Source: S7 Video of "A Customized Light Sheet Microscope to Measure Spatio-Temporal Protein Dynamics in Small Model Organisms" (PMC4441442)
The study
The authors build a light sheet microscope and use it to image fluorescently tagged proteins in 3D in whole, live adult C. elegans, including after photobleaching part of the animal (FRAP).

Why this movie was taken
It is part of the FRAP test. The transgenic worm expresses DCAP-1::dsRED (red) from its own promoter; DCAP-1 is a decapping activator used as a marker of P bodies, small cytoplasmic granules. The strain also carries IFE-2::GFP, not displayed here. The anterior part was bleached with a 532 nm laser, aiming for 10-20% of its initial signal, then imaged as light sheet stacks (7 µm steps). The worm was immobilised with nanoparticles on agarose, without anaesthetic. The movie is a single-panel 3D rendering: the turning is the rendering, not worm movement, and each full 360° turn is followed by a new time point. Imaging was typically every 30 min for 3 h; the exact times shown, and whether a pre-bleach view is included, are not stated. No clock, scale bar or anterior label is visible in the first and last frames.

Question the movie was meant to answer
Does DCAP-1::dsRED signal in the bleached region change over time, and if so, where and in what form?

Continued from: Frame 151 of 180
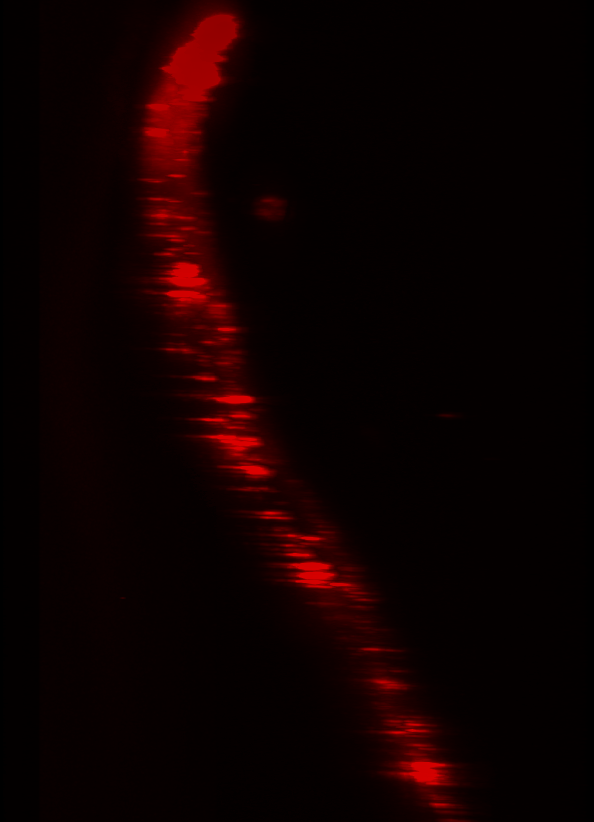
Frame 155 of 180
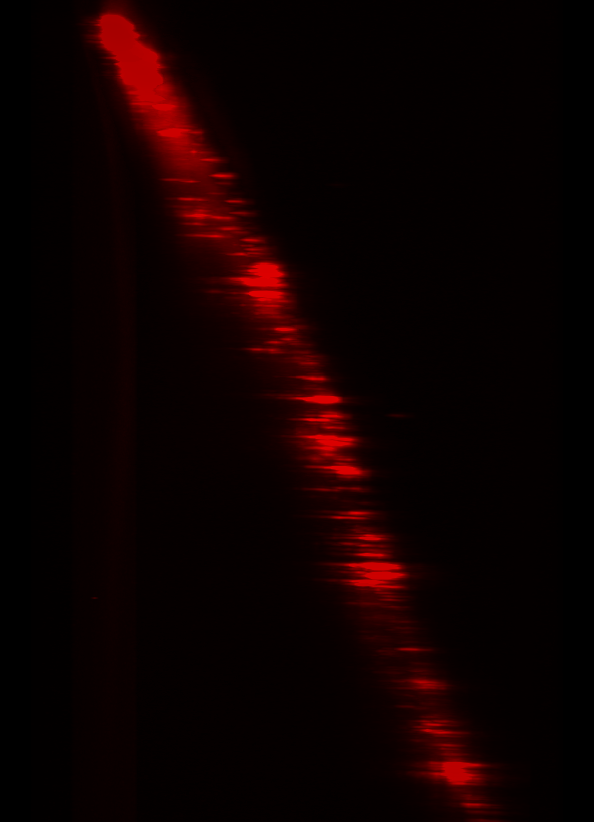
DCAP-1 shows no change here that can be credited to the worm. P-body clusters keep their axial order, spacing and apparent size as the curved body closes into a nearly straight edge-on line, so this is still probably the fifth time point. The head mass narrows only as its outline turns. Its rear edge stays at the same axial level, so there is no further sign of recovery or of DCAP-1 spreading into the midbody.

This edge-on view adds the remaining body axis, probably left-right. Just behind the haze, small granules lie along one side with dimmer diffuse signal on the other, and the anterior midbody cluster sits near the granular side. Granules and diffuse signal are therefore partly separate here too, so some P bodies could belong to hypodermis or another outer tissue while the haze comes from deeper gut. That is a guess, because the granules' lopsided streaks along the depth axis could add to the apparent haze.

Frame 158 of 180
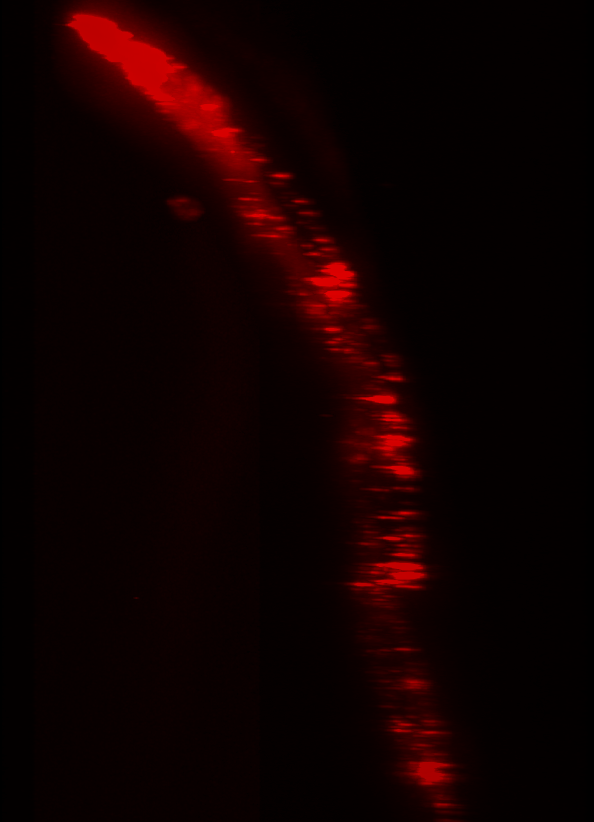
DCAP-1 shows no change over this short interval that can be credited to the worm. P-body clusters keep their axial order and spacing as the curve reopens, and the head mass stays continuous with its rear edge in place, so this is probably still the fifth time point, with no further recovery visible.

The turn does test my caveat that streaked granules were feeding the haze. As the streaks shorten, a smooth band remains along the concave flank from behind the head to at least the anterior midbody cluster, so the diffuse signal is mostly real. Two rows of granules separate there: one lies over the band, and the other, on the convex flank, has little haze around it. The second row could be P bodies in a thin outer tissue such as hypodermis, and the first could share gut cells with cytosolic DCAP-1, though gut autofluorescence could still supply the band.

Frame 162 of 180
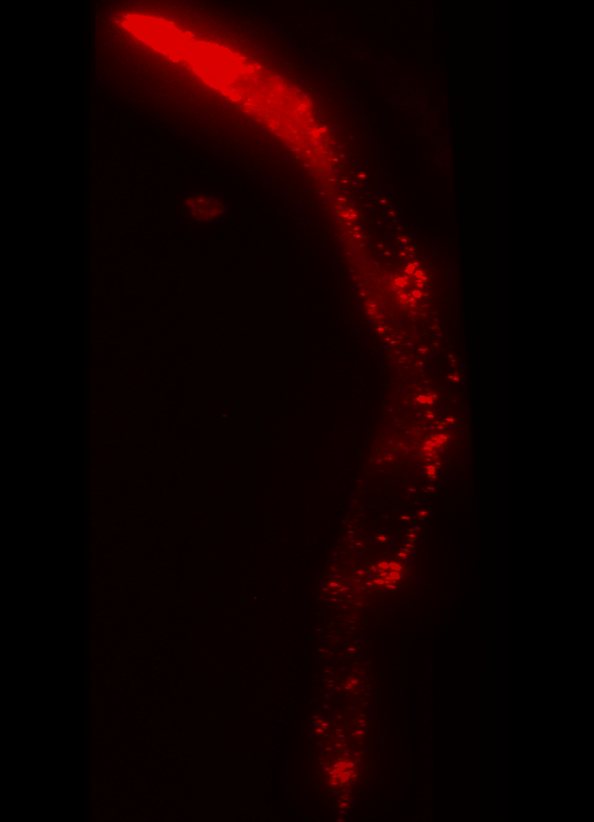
DCAP-1 shows no change over this interval that can be credited to the worm. P-body clusters keep their axial positions and the head mass neither spreads nor gains clear signal as the view nears face-on, so this is probably still the fifth time point, without further visible recovery. A slight waist persists in that mass, so its two original patches may be joined by saturated signal more than by true merging.

The anterior midbody cluster opens into a ring of rounded bodies around a darker centre, which would suit granules packed around a nucleus in one large cell. A similar ring of finer puncta was already there at the start, so it did not form during the movie. At about 5% of body length the cluster is several times wider than a coelomocyte (10–15 µm, PMC10298762). An intestinal cell fits better, though without a marker this is a guess.

Granules border the haze's inner side near the head but its outer side further back, so my suggestion that they share gut cells throughout looks weaker.

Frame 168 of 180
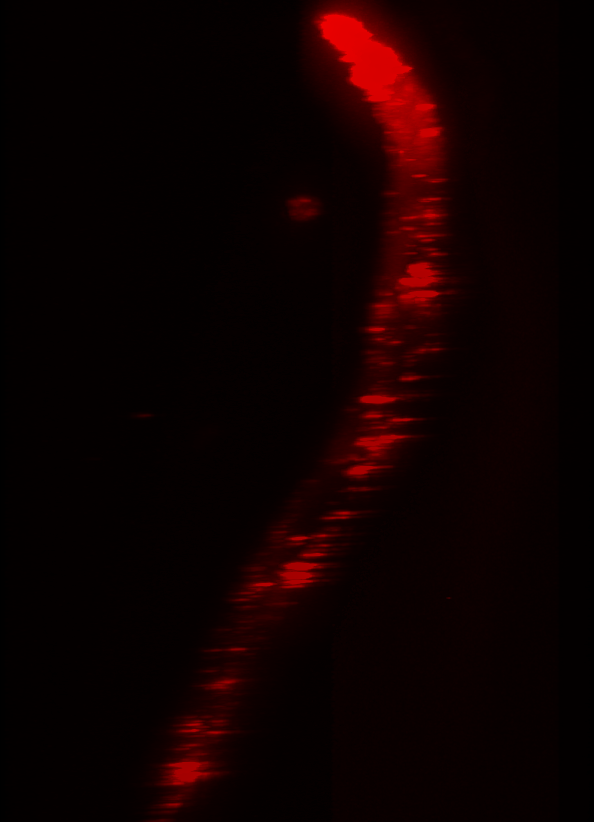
DCAP-1 shows no change here that can be credited to the worm. P-body clusters keep their axial order and spacing, and the rear edge of the head mass stays at the same level, so this is probably still the fifth time point, with no further recovery visible. Granules lengthen together only across the body, as coarse depth sampling predicts.

The waist in the head mass persists from this oblique side, which strengthens the view that two DCAP-1-rich patches, perhaps in different parts of the pharynx, are joined by saturated signal.

The anterior midbody cluster hides its dark centre but remains little wider than the streak of a single granule group. Its granules therefore probably occupy a shallow layer, which suits one flattened cell or a few neighbours, though depth resolution is too poor to tell which. The haze still extends beyond the granules on the concave side, supporting partly separate diffuse and granular populations.

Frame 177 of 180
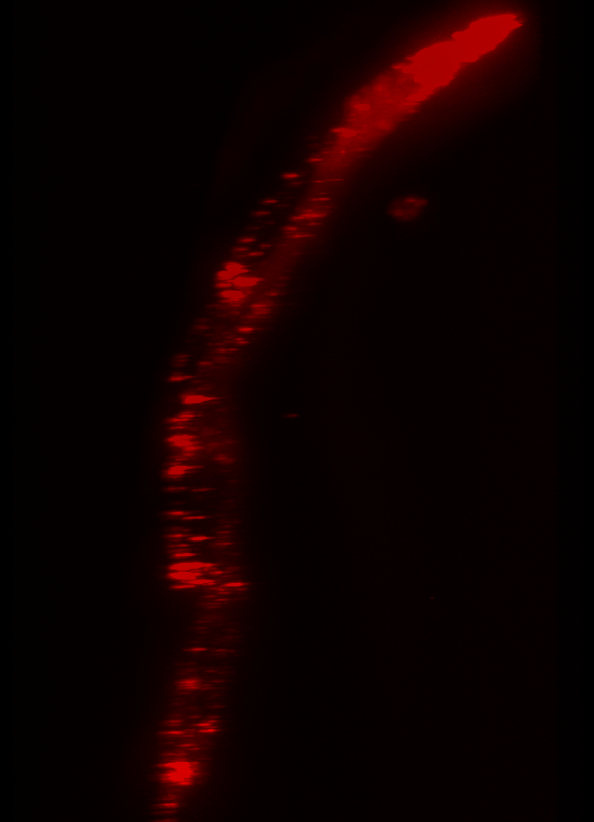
DCAP-1 shows no change here that can be credited to the worm. P-body clusters keep their axial order and spacing as the body passes through edge-on and curves the other way, so this is probably still the fifth time point. The head mass looks dimmer, but gradually and with the viewing angle, so this is not loss of recovered signal.

The signal just behind the head now looks mottled, with brighter lumps in the haze, so calling it smooth was too simple there. Cytosolic DCAP-1 coexisting with P bodies would give this texture, but so could autofluorescent gut granules. Further back, one row of granules again separates from the haze while another stays over it, supporting at least two populations.

With the movie almost over, the steps into the third and fifth time points remain the only evidence for local recovery, because there the head and haze gained more than the oval beside the worm. The steps into the second and fourth brightened everything, including that oval. With the head clipped, neither the extent nor the source of recovery can be settled.

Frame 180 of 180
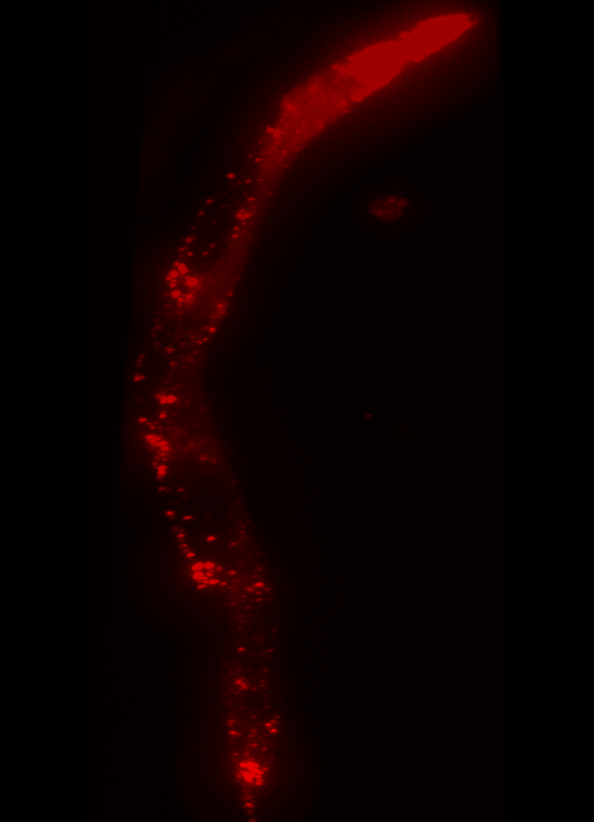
DCAP-1 ends the movie without a further change that can be credited to the worm. P-body clusters keep their axial order and spacing, and the rear edge of the head mass stays put, so this is probably still the fifth time point. The streaked granules become compact puncta as the view nears face-on.

Both main midbody clusters now open into bunches of rounded bodies, the anterior one again around a dark centre. Their similar make-up suggests a shared cell type, probably a large one such as intestine, but true P bodies and aggregates of the tagged protein remain indistinguishable. A few lumps persist in the haze behind the head, so its mottling was not only streaking; P bodies within cytosolic DCAP-1 or autofluorescent gut granules would both fit.

Overall, discrete granules persist along the body, and the head looks far brighter than at the start. The embryo-like oval has brightened about 2.7-fold, however, which alone would turn the first head into a nearly solid mass, so most of the contrast is not recovery. The extra anterior gain is small and stepwise, diffuse and perhaps granular. New synthesis or dsRED maturation could explain it.

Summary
DCAP-1 activates mRNA decapping and gathers in P bodies, which exchange components with the cytoplasm. Dispersed DCAP-1 and P bodies can therefore both regain fluorescence after bleaching, through new synthesis, dsRED maturation or unbleached protein within the same cells.

The movie holds five time points of 36 frames each, starting at frames 1, 37, 73, 109 and 145. No clock gives their spacing, and the companion IFE-2::GFP and merged movies hold six, so one may be missing here. The display brightens throughout: an embryo-like oval beside the worm gains about 1.6-fold at the second time point, nothing at the third, 1.6-fold at the fourth and under 10% at the fifth. A speck outside the worm also more than triples overall. At the fourth time point everything is blurred along the body axis, including the oval, so granules look swollen; at the fifth they sharpen again. The tail extends rearward by about 1.5% and then 1% of body length over the first two steps. Midbody clusters largely keep their places and order. Within each turn, I saw no change that could be credited to the worm.

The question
Only weakly. The head changes from separable puncta to a nearly solid mass, the haze behind it brightens and a band extends along the concave flank, but most of this is not local. Brightening frame 1 by the oval's overall gain of about 2.7 largely reproduces the head and haze of the last turn. Two steps do favour the anterior. At the third time point head and haze gain about 20–30% with the oval unchanged, and at the fifth the haze gains 12–17% against 6–10% in the oval. The fourth shows the opposite, so there is no clear net excess from first to last. If real, the anterior gain is diffuse and perhaps granular; clipping hides head P bodies. The oval is an imperfect reference, because an embryo can make its own DCAP-1.

The head end is the likely bleached region. In the IFE-2::GFP movie of what looks like the same worm, the tissue behind the head starts dim and gains about threefold while the midbody changes by about 10%. No pre-bleach view of DCAP-1 is evident here, so percent recovery cannot be given.

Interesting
First, both main midbody clusters are bunches of rounded bodies, the anterior one around a dark centre from the start (frames 1, 162, 180). At about 5% of body length that cluster is too large for one coelomocyte (10–15 µm, PMC10298762). They could be P bodies around an intestinal nucleus or dsRED aggregates. The pattern is fairly sure, its identity is not; co-label CGH-1, nuclei and intestine.

Second, granules and diffuse signal partly occupy opposite flanks (frames 121, 158). Tissues may differ in how much DCAP-1 they keep in P bodies, or gut autofluorescence, which reaches red wavelengths (PMC4931842), may supply the haze. Confidence is moderate for the separation, low for the cause. Image non-transgenic worms, and add hypodermal and intestinal markers.

Third, the anterior gain comes in two steps, into the third and fifth time points, and not smoothly. It could reflect slow dsRED synthesis and maturation, or only differences in light-sheet alignment. Confidence is low. Repeat with unsaturated stacks, fixed display, fluorescent beads beside the worm, an unbleached control and a translation inhibitor.

